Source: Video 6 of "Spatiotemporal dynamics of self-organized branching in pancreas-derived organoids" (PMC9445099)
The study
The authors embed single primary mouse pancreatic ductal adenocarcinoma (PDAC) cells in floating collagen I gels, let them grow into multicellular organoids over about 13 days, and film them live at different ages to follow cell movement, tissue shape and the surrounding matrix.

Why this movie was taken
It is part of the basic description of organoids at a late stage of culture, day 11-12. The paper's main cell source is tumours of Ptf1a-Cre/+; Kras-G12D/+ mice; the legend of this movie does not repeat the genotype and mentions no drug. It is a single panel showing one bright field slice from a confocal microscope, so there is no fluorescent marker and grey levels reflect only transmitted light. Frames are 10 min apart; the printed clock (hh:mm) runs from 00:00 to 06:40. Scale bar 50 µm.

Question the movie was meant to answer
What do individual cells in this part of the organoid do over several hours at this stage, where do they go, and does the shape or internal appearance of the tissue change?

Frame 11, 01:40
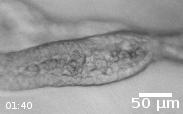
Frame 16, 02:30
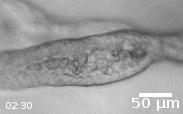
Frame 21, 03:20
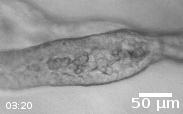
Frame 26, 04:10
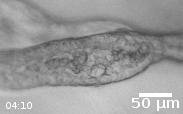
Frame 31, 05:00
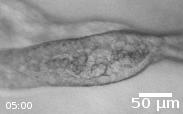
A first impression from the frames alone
Slow preparation, then abrupt inversion: a tented border becomes a convex dome over a pale body within about 20 minutes. Seen: two dark strokes lie at this border from the first frames. By about 02:50-03:40 they form a shallow tent over a brightening wedge. At 04:00 a smooth, roughly 20 µm body with a convex cap stands there. The border goes from peaked to rounded in at most two frame intervals after hours of little change. Established: epithelial cells can be extruded by contracting neighbours, and the authors present this movie as extrusion. Inference: the two-speed course suggests a threshold step, such as loss of the cell's last basal or lateral attachment, sudden cortical rounding, or release of confining tension. Steady squeezing by neighbours would give a more gradual rise.

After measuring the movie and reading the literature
A wall cell rounds up within thirty minutes
In one branch of one mouse pancreatic tumour organoid, a spot on the inner wall that had hardly moved for nearly four hours turned within 20-30 minutes into a round, pale body about 17-20 µm wide bulging inward; the authors circle what is almost certainly this event as a cell being extruded.

This report rests on one event in one branch. The tests that would settle its cause, z-stacks, DNA and membrane labels and one-minute frames, cannot be run on this movie.

Late in culture, branches of these tumour organoids have a lining layer around a core that is becoming a lumen. On the lower wall of the filmed branch, two dark strokes mark the border between layer and core. For nearly four hours they shift by 0.7 pixel or less, about 1 µm. Then a pale, dark-rimmed body about 17-20 µm wide stands up between them. The border in the middle rises about 6-8 µm through intermediate positions, while the strokes on both sides stay where they were. A new dark line appears below the left half one frame before the dome. Most of the change falls between 03:40 and 04:10.

The change is real and is the largest in the movie. There is no stage jump or global focus step. It is not perfectly isolated: 7 of the 15 largest tile changes fall in the same three frames, some on the opposite wall.

Two parts of the description need correcting. It is not an inversion, because tent and dome both point toward the core. The 'slow preparation' is mostly stillness, with a modest brightening that reverses just before the event.

The best explanation, at about 65%, is that a lining cell rounds and bulges inward as extrusion begins. That it is one cell, that neighbours close beneath it and that it detaches are inferred. It never leaves the wall in the movie. A body entering the slice fits the persistent side strokes and the blurred outer contour beneath, and cannot be excluded. Mitosis is possible too, as some cells still cycle at this age, though the body is recognisable for at least two hours. A fluid pocket would have to grow more than ten times faster than ordinary microlumens in this system.

The source paper already has the event: Figure 3d circles a bright round body at 07:00 that is not clear at 06:50, on the same branch at the same place, and calls it extrusion. The match is by eye. No kinetics were found in text or supplements. A follow-up paper labels actin and caspase in the same process, and stepwise extrusion is known in other epithelia.

The threshold idea is allowed but untested, since ordinary rounding would look the same at this sampling. The only testable other movie, S7, shows no such event.

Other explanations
(1) Body enters the slice from above or below, about 14%. For: single slice; old side strokes persist; contour beneath blurs; nearby regions change too. Against: no global focus step; the central border moves through y 67 and 65 rather than being replaced at once.
(2) Mitotic rounding, about 13%. For: round pale body, fast rise; gut organoid cells round apically in mitosis; proliferation is not over, the Ki67 ratio in Fig. 2e being roughly 0.45 at day 11 and 0.1 at day 13 (read by eye); Src-transformed zebrafish cells extrude in early mitosis. Against: no clear division seen, and a body recognisable for at least 2 h, against 48 min for mitosis in zebrafish EVL (different tissue). The inside is mottled, so a division cannot be excluded.
(3) Fluid pocket or clear microlumen, about 7%. For: pale with a dark rim. Against: about 250 µm² in 20-30 min is more than 10 times the published medians of 719-792 µm²/day and above the 'blow-up' median of 9,919 µm²/day (extrapolation mine). Sudden filling from elsewhere remains possible.
(4) Compression or registration artefact, about 1%: visible in raw frames, and the authors' figure shows a matching body.

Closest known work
Nearest: PMC9445099 (source; passages and two figures opened): the event itself, as two consecutive stills. PMC11269295 (same system; passages opened): apical and basal cell elimination with actin rising before caspase, imaged every 25 min, and lumen swelling rates; its videos were not available. Left as new: only the timing, position and shape measurements of this one event.
PMC12571905 (passages opened): MDCK cells shrink transiently, about 6.5 min, before live extrusion; a preparatory step, other tissue and time scale.
PMC9233712 (passages opened): Drosophila notum extrusion has an onset inflection and late actomyosin in the last 10 min; apical area measured, not a bulge.
PMC6224566 (passages opened): Src cells extrude in early mitosis. PMC5702049 (passages opened): apical mitotic rounding in gut organoids. PMC8860846 (passages opened; review); PMC7349681 (not opened; review).

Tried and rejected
Right-flank jump of 15 µm from the kymograph: withdrawn, the old stroke stays and a separate line appears. Wall halving under the body read from the kymograph: replaced by the narrower finding of a new lower line on the left half. Pre/post projection index as a specificity control: gave steps in every window, partly by construction and perhaps partly because the surroundings did change; replaced by checks. Unregistered S7 tile test: changes up to 15.6 at frame 36; the re-aligned test and a close view found no such event there. Circle-rim completeness as proof of a cell. Finding the S6 branch in S5: no credible match. Snap-through and tug-of-war literature: nothing relevant.

